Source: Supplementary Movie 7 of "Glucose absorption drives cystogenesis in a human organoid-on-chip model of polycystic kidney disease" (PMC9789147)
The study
The authors grow kidney organoids from gene-edited human pluripotent stem cells lacking PKD1 or PKD2, which form fluid-filled cysts, place them in microfluidic channels with or without flow, and test how flow, medium volume and glucose relate to cyst growth.

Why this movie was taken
It is a pulse and washout test with a fluorescent glucose analogue. Three PKD1-/- organoids, under continuous flow, receive 36.5 µM 2-NBD-glucose for 24 h, then medium with only unlabelled glucose for 24 h. Rows: cyst #1, #2, #3. Columns: phase contrast (grey), NBD glucose (green, GFP channel, widefield), merge. Green reports the labelled glucose, which may also be in the medium. Organoids have cystic and non-cystic compartments. The printed clock, apparently hours:minutes, runs from 00:00 to 47:40. Scale bars 300 µm (the label in row 3 is hard to read). The exact frame of the medium switch is not stated.

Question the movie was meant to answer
Does the green signal in the organoids and cysts change during exposure to labelled glucose and after its removal, and if so where and how fast?

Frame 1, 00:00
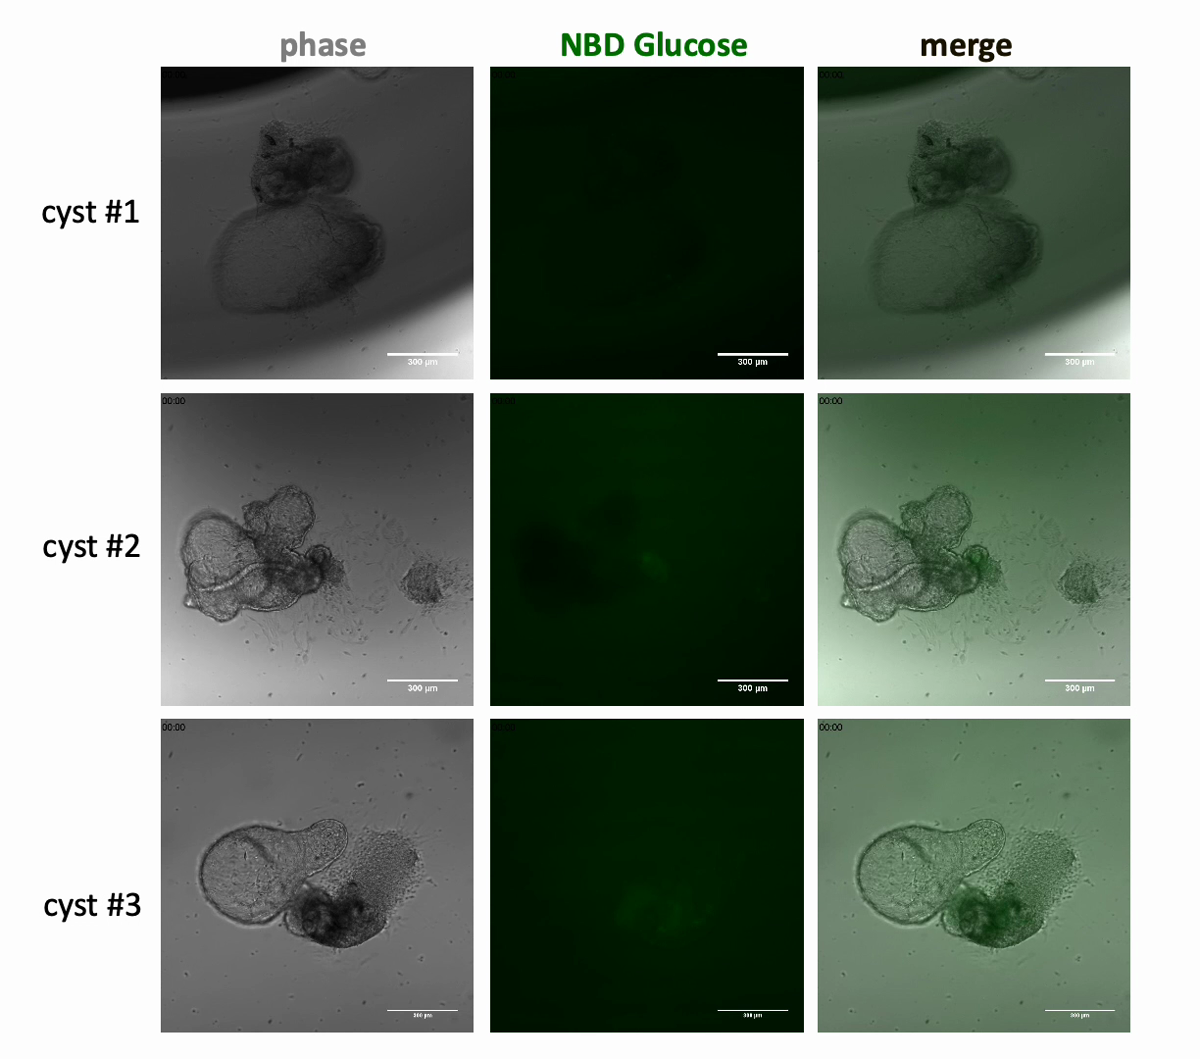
Each PKD1-/- organoid pairs swollen cysts, where a thin epithelium encloses a fluid-filled lumen, with a dense non-cystic compartment; in organoids #2 and #3, cells have also spread away from the main body. In kidney tubules, proximal cells normally take up glucose through sodium-coupled SGLTs at the apical membrane and release it through basolateral GLUTs, with water following the transported solute. Loss of polycystin-1, a membrane protein that helps restrain tubule diameter, lets tubules balloon into cysts. A cyst could therefore grow by secreting fluid inward or by absorbing solute and water from the medium, depending partly on which way its apical membrane faces, which these images cannot show.

The pulse asks whether cells take up 2-NBD-glucose and whether it reaches the lumen; the washout asks whether it stays. Cells can phosphorylate this analogue but hardly metabolise it further, so signal reports uptake and retention rather than full glucose use.

At 00:00 the organoids hold little detectable label. The main cysts of #2 are darker than their surroundings, consistent with lumens that have not filled. Faint signal in the dense parts of #2 and #3 could be early uptake or autofluorescence, since no pre-label frame is available.

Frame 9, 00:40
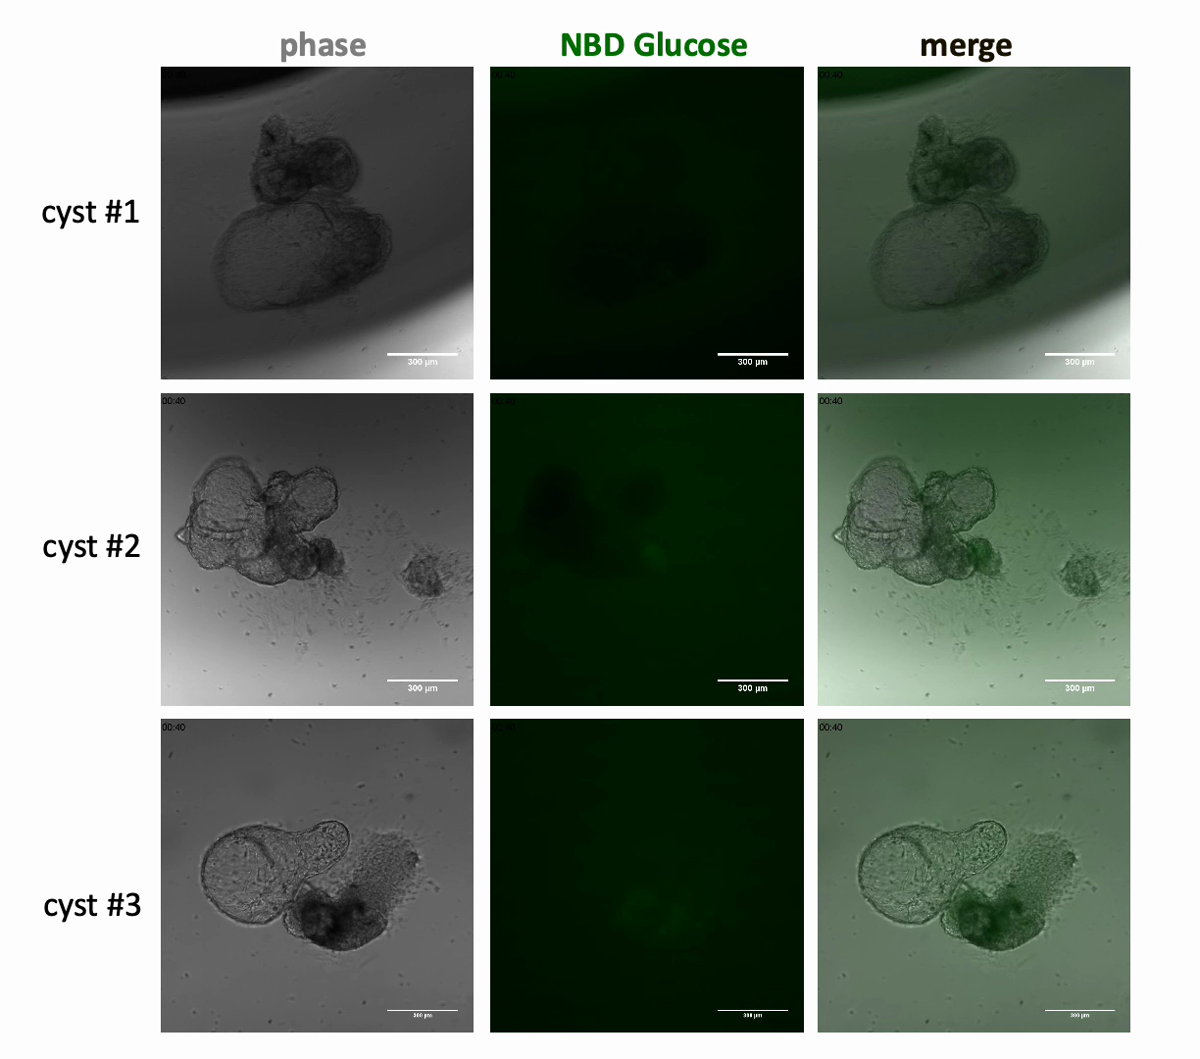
Forty minutes into the recording, the organoids have not visibly accumulated 2-NBD-glucose. The dense compartments of #2 and #3 remain as faint as at the start, or slightly fainter in #3, so that early signal now looks more like autofluorescence than progressive uptake. Transport may have begun below detection, and it is unclear how much labelled medium has reached the chambers.

The cysts of #2 swing around their dense, attached end, mostly within the first 20 minutes, while the neighbouring outgrowth stays in place. This is probably flow pushing a compliant, fluid-filled sac on its tether; the change in outline is too closely tied to that rotation to count as growth. The dark zones move with the cysts, and a similar one now shows faintly over the large cyst of #1. That fits lumens holding less label than the surrounding fluid: in widefield, an unfilled cyst displaces fluorescent medium and looks dark. Entry into the lumen therefore has yet to become detectable.

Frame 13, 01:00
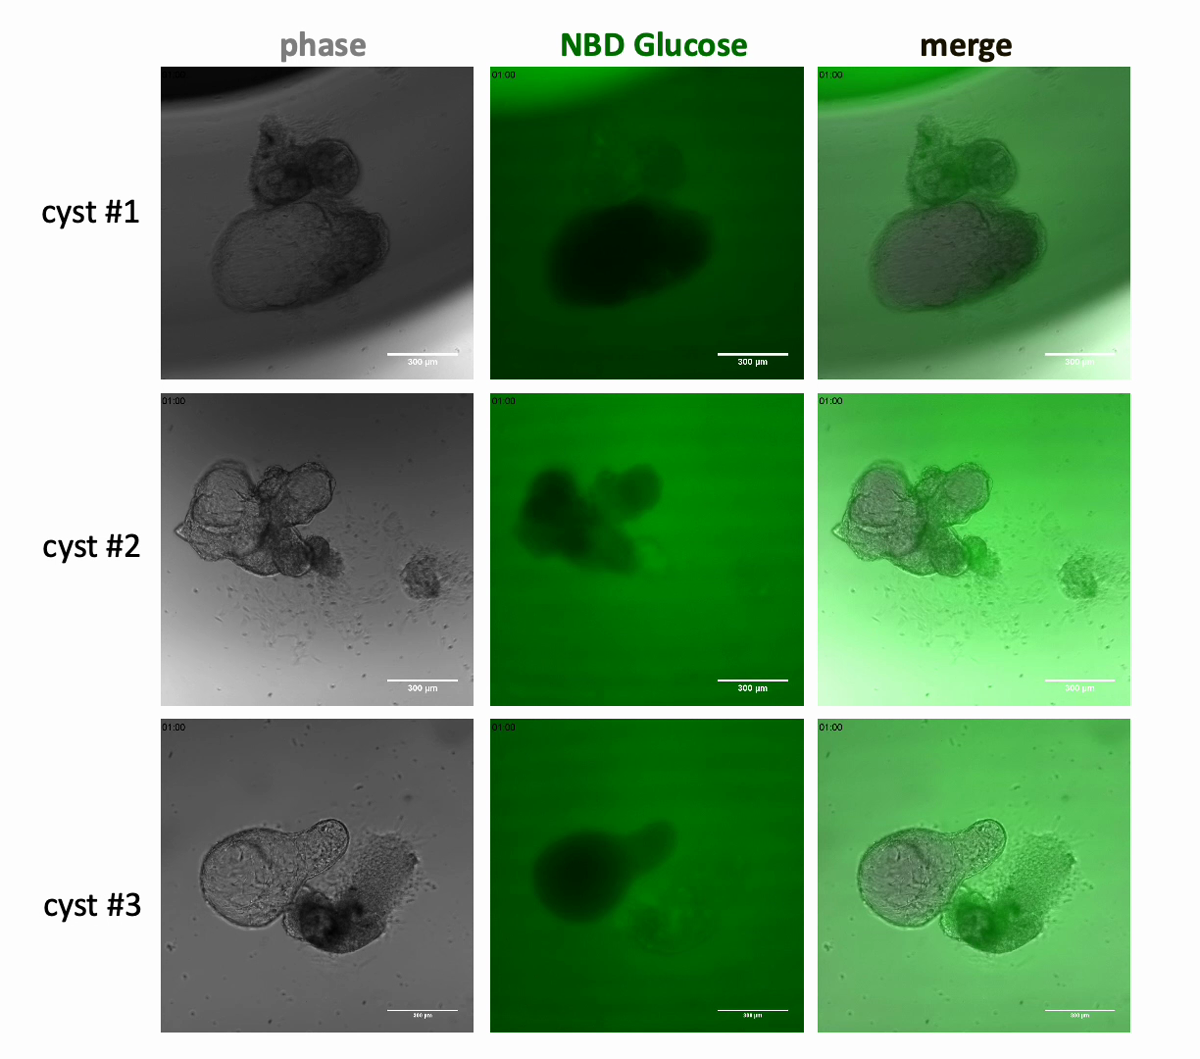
Labelled medium has now reached all three organoids, and the cyst epithelium is keeping most of it out of the lumen. Signal outside the tissue rises sharply between 00:40 and 01:00, too fast and too uniformly to be cellular uptake, while the cysts stand out as dark silhouettes. A molecule this small would diffuse across an open lumen of a few hundred micrometres within minutes, so the wall probably limits entry, with tight junctions sealing the gaps between cells and transporters moving sugar slowly. If the label arrived just before this frame, though, the barrier has barely been tested. The smaller cyst of #1 and the narrow bud of #3 look less dark, probably because thinner sacs displace less fluorescent medium.

The dense compartments of #2 and #3 nearly match or slightly exceed the medium, which could reflect early uptake, label between cells or autofluorescence. The low signal through 00:40 therefore mainly reflected late label delivery and says little about transport.

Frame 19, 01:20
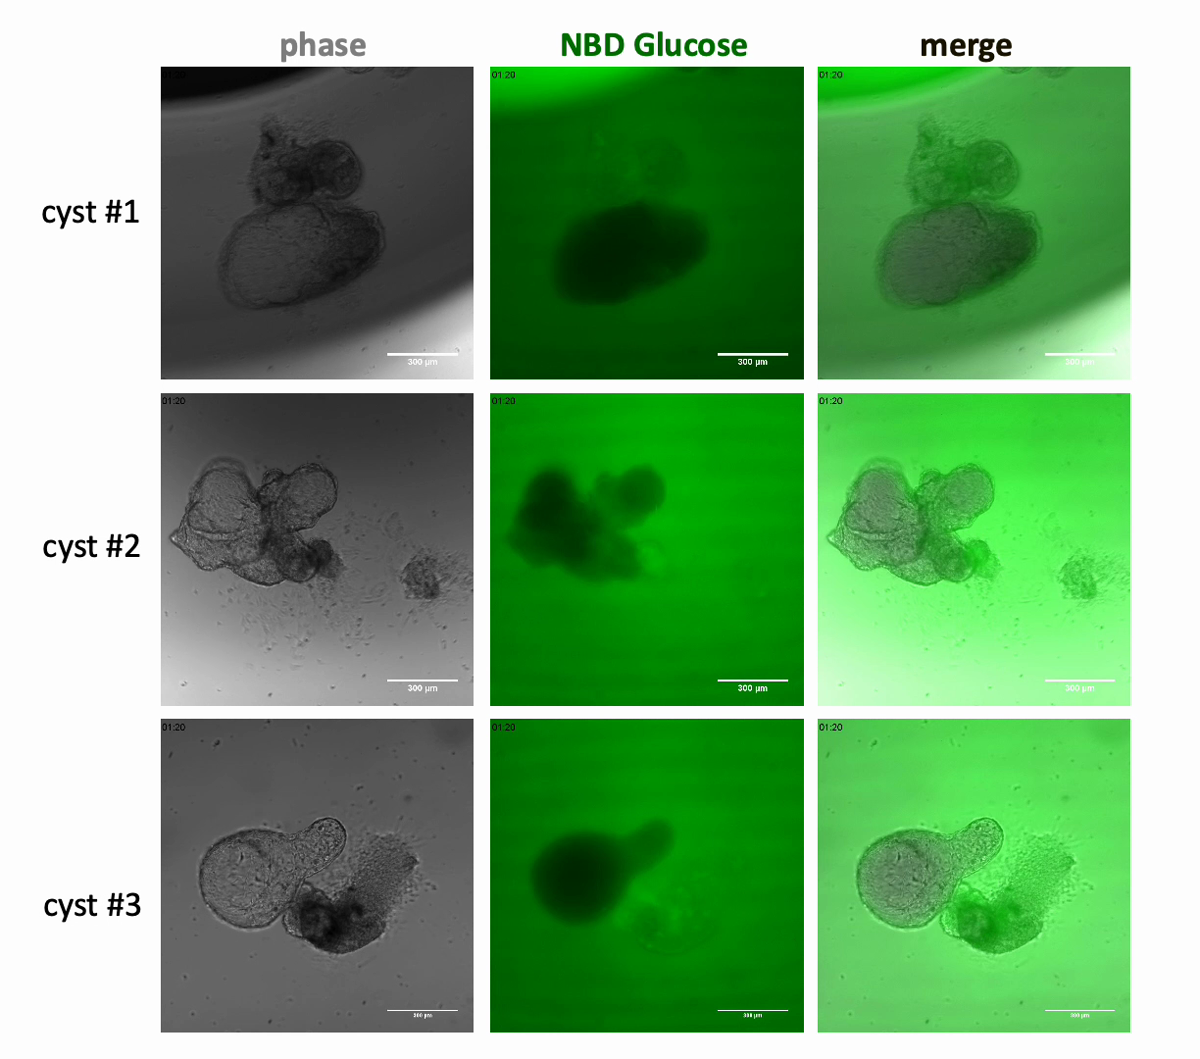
The cyst walls have now held back labelled glucose through at least 20 minutes of exposure, which strengthens the case for a real epithelial barrier. 2-NBD-glucose is still building up in the medium around all three organoids, yet the main cysts stay dark and stand out more sharply. Their lumens are therefore gaining label much more slowly than the medium, if at all. Slow transport across the cells would still be too small to see, especially with out-of-focus medium glow overlying each cyst.

The dense compartments of #2 and #3 now rise slightly above the brighter medium, with a patchy, speckled texture in #3. Because they keep pace with the medium rather than darkening against it, their cells are probably starting to take up label, although label trapped between cells could look the same.

The cysts of #2 shift again on their tether, and the large cyst of #1 looks slightly smaller in outline. Tilting under flow could explain both, so neither shows a change in volume.

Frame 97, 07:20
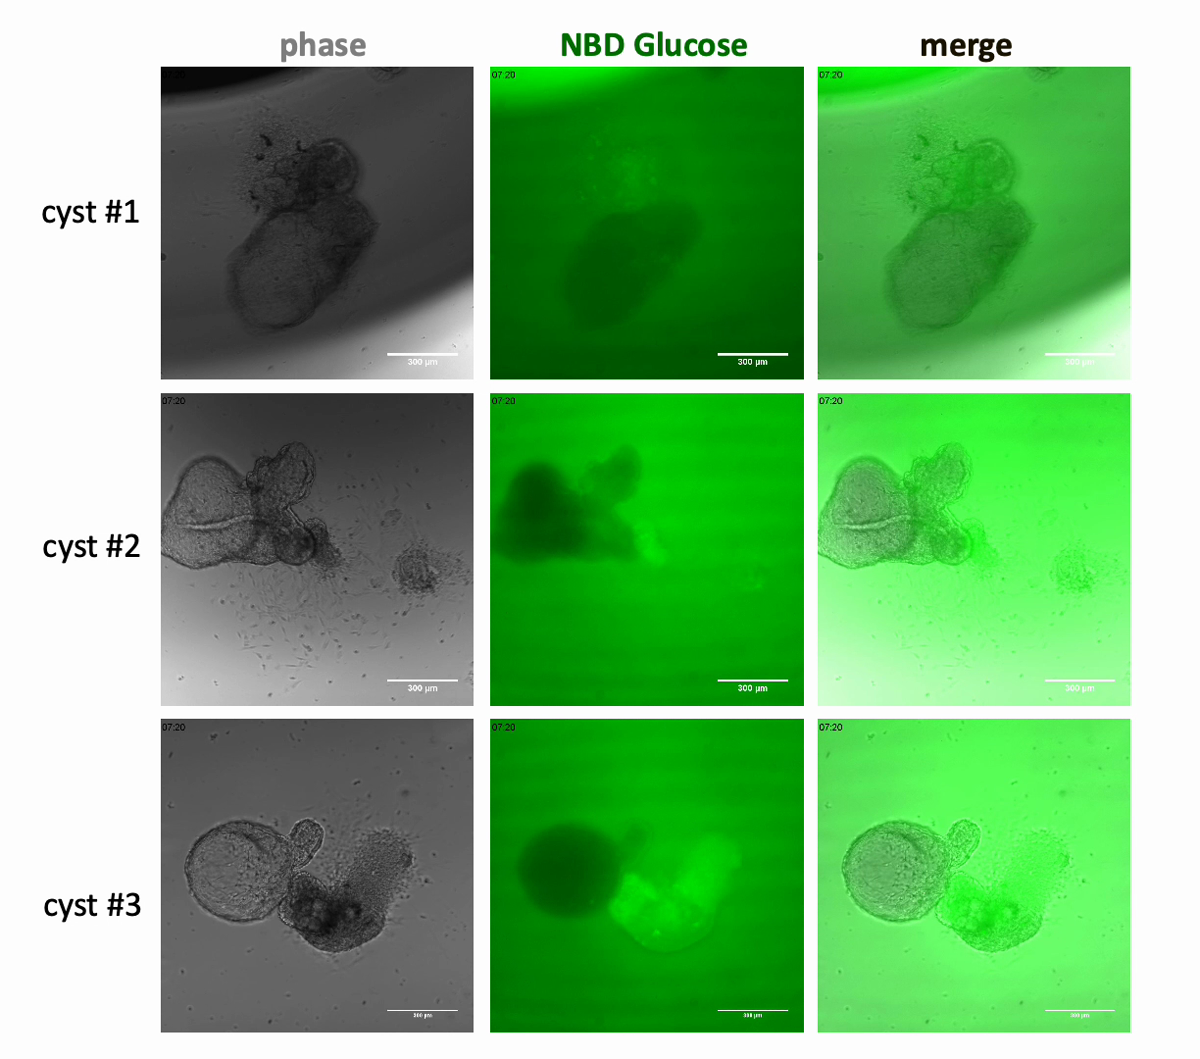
The non-cystic cells are now accumulating 2-NBD-glucose. In #3 the dense compartment rises above the medium by about 02:20 and keeps brightening after the medium has nearly levelled off, with its outgrowth following. The dense edge of #2 brightens too, and bright spots appear in the non-cystic part of #1. Label simply sitting between cells should not exceed the medium, so these cells probably concentrate it, either by phosphorylating what GLUTs let in or by sodium-coupled uptake: in a human proximal tubule cell line, part of 2-NBDG uptake needs sodium and falls with an SGLT2 inhibitor (PMC6328422). Binding to cells or debris remains possible, since in T cells this label is not blocked by GLUT inhibitors (PMC7116014).

The cysts are gaining label more slowly. Signal over cyst #3 climbs from about 40% to 60% of the medium between 01:20 and 07:20, while its dark silhouette keeps the same height. This suggests a leaky or transporting wall rather than an absolute barrier. Contrast fades most in #1, but #1 also turns and blurs, so overlying glow may contribute; #2 stays darkest.

The main cyst of #3 becomes rounder and slightly wider as its bud narrows. Fluid absorption could do this, as could fluid moving out of the bud.

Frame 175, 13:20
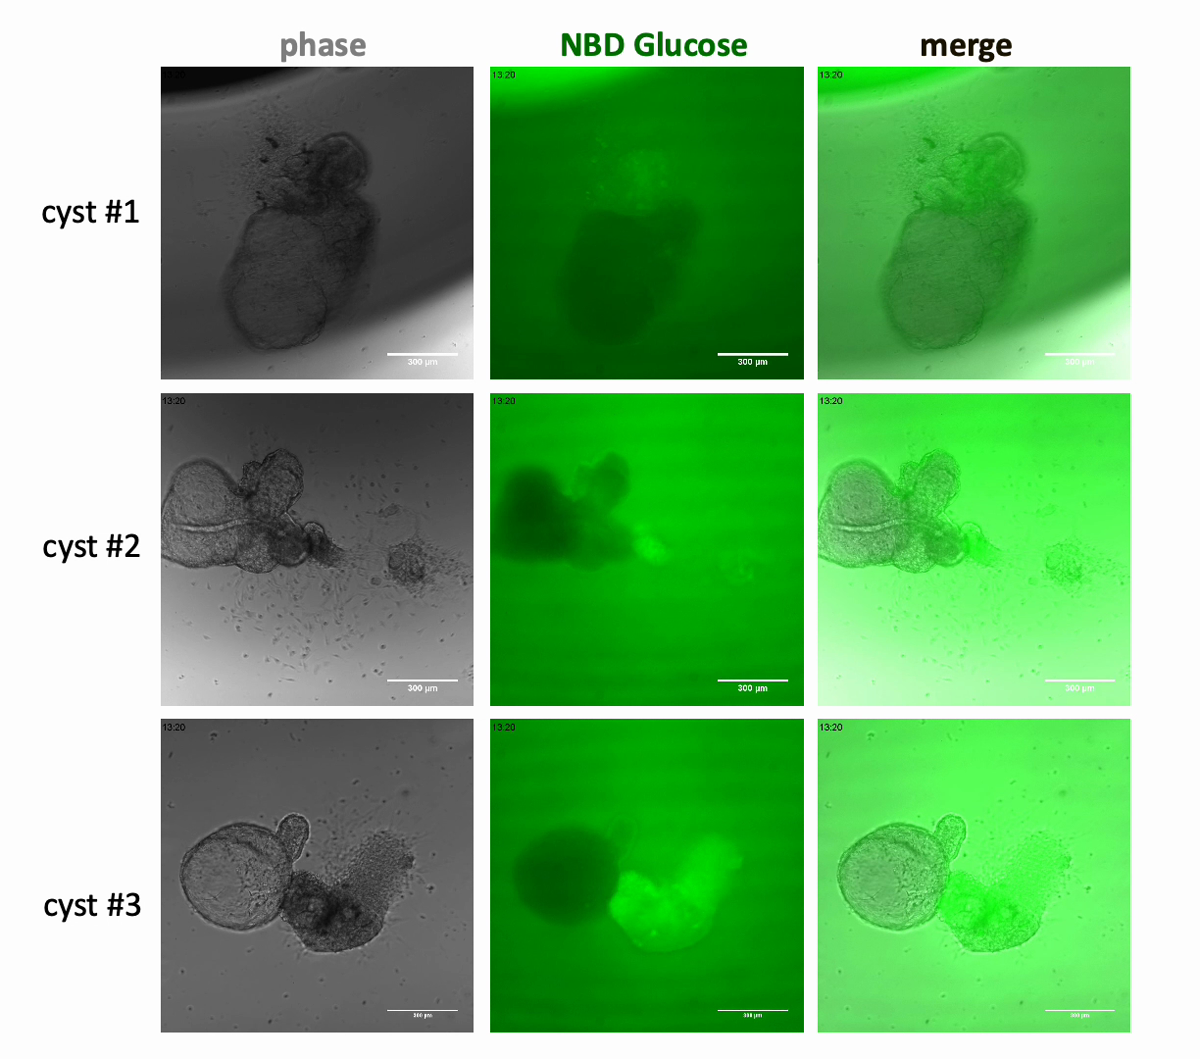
The non-cystic cells keep concentrating 2-NBD-glucose, while the exchange between cyst #3 and the medium approaches a balance. Signal over cyst #3 creeps up to about two-thirds of the medium by roughly 11:20 and then stops rising, although its silhouette remains. Entry has probably come to match exit and dilution by incoming fluid, rather than the lumen staying sealed; part of this signal is medium above and below the cyst, and part may sit in the wall. The main cysts of #2 stay darker, at about half the medium. The dense part of #3 and its outgrowth brighten a little further and more evenly above a nearly steady medium, and the dense edge of #2 and the non-cystic part of #1 stay brighter than their surroundings, which fits continued cellular uptake.

The large cyst of #1 gradually lengthens and rounds, and the main cyst of #3 widens slightly without its bud collapsing. Net fluid entry is therefore plausible, by absorption or secretion, although tilt could account for part of the change in #1. Cyst #1 darkens slightly again as it fills out, so some of its earlier fading probably reflected orientation or thickness, though incoming fluid could also dilute luminal label.

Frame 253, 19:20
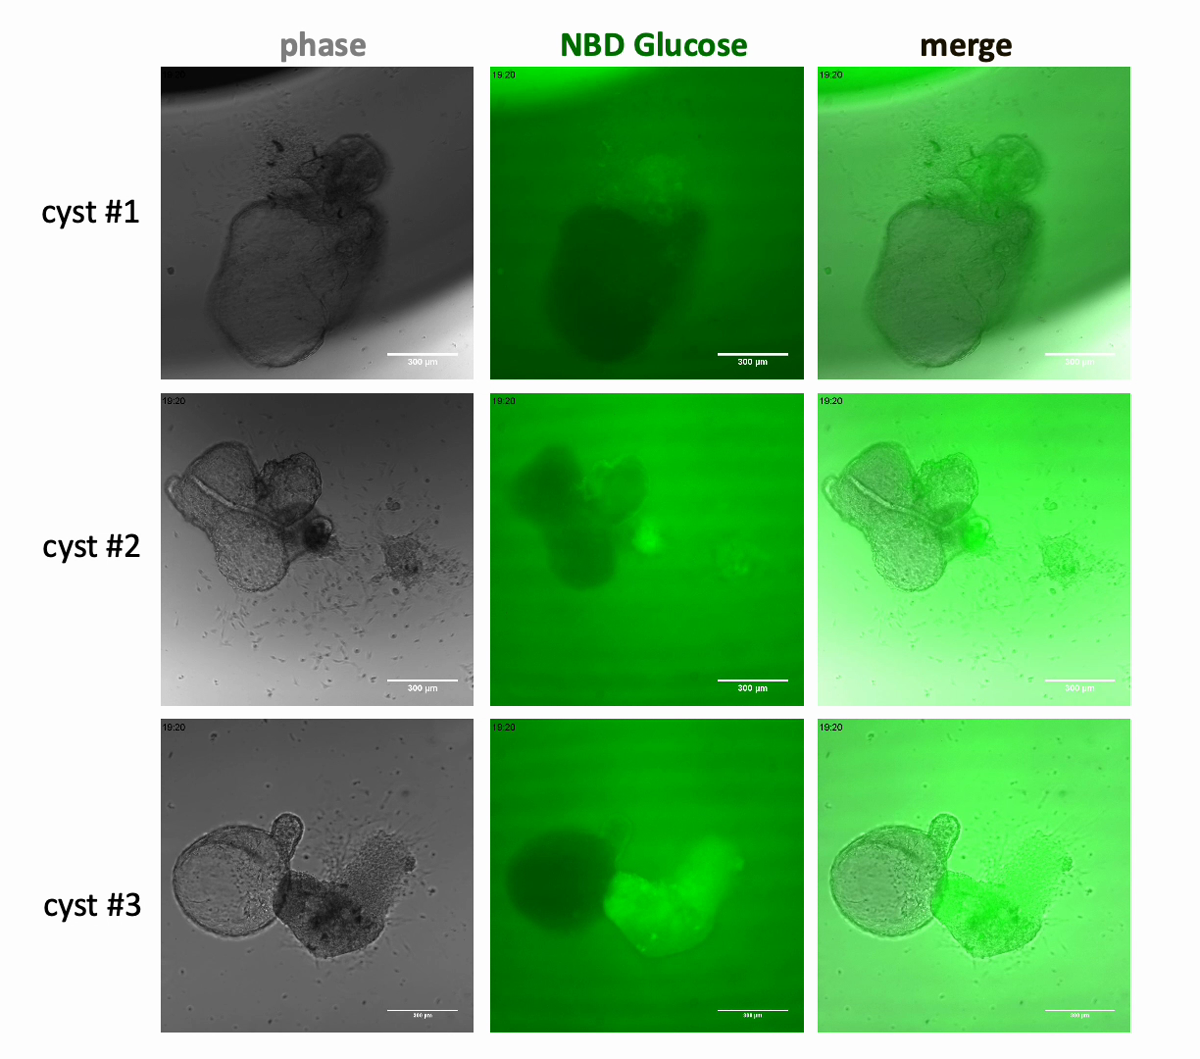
The cysts keep taking in fluid while cyst #3 holds a steady share of 2-NBD-glucose. The large cyst of #1 expands steadily in both length and width, which makes net fluid entry more likely than tilt alone, and it darkens as the deeper lumen displaces more labelled medium or incoming fluid dilutes its label. The main cyst of #3 enlarges only slightly, and its signal stays at about two-thirds of the medium, so any label still entering is offset by exit or dilution. Swelling without a further rise in signal does not rule out glucose-driven absorption, because natural glucose in the medium is not seen here; secretion also remains possible.

In #2, the cysts swing on their tether and a lower lobe comes into view. Their darkness then weakens within the last hour, as the outline narrows. That timing fits a thinner orientation or partial deflation better than steady transport; an open rupture would probably have erased the remaining contrast.

The dense tissue of #3 stays bright but gains no more, suggesting that uptake is now nearly balanced by loss, or that trapping is saturating.

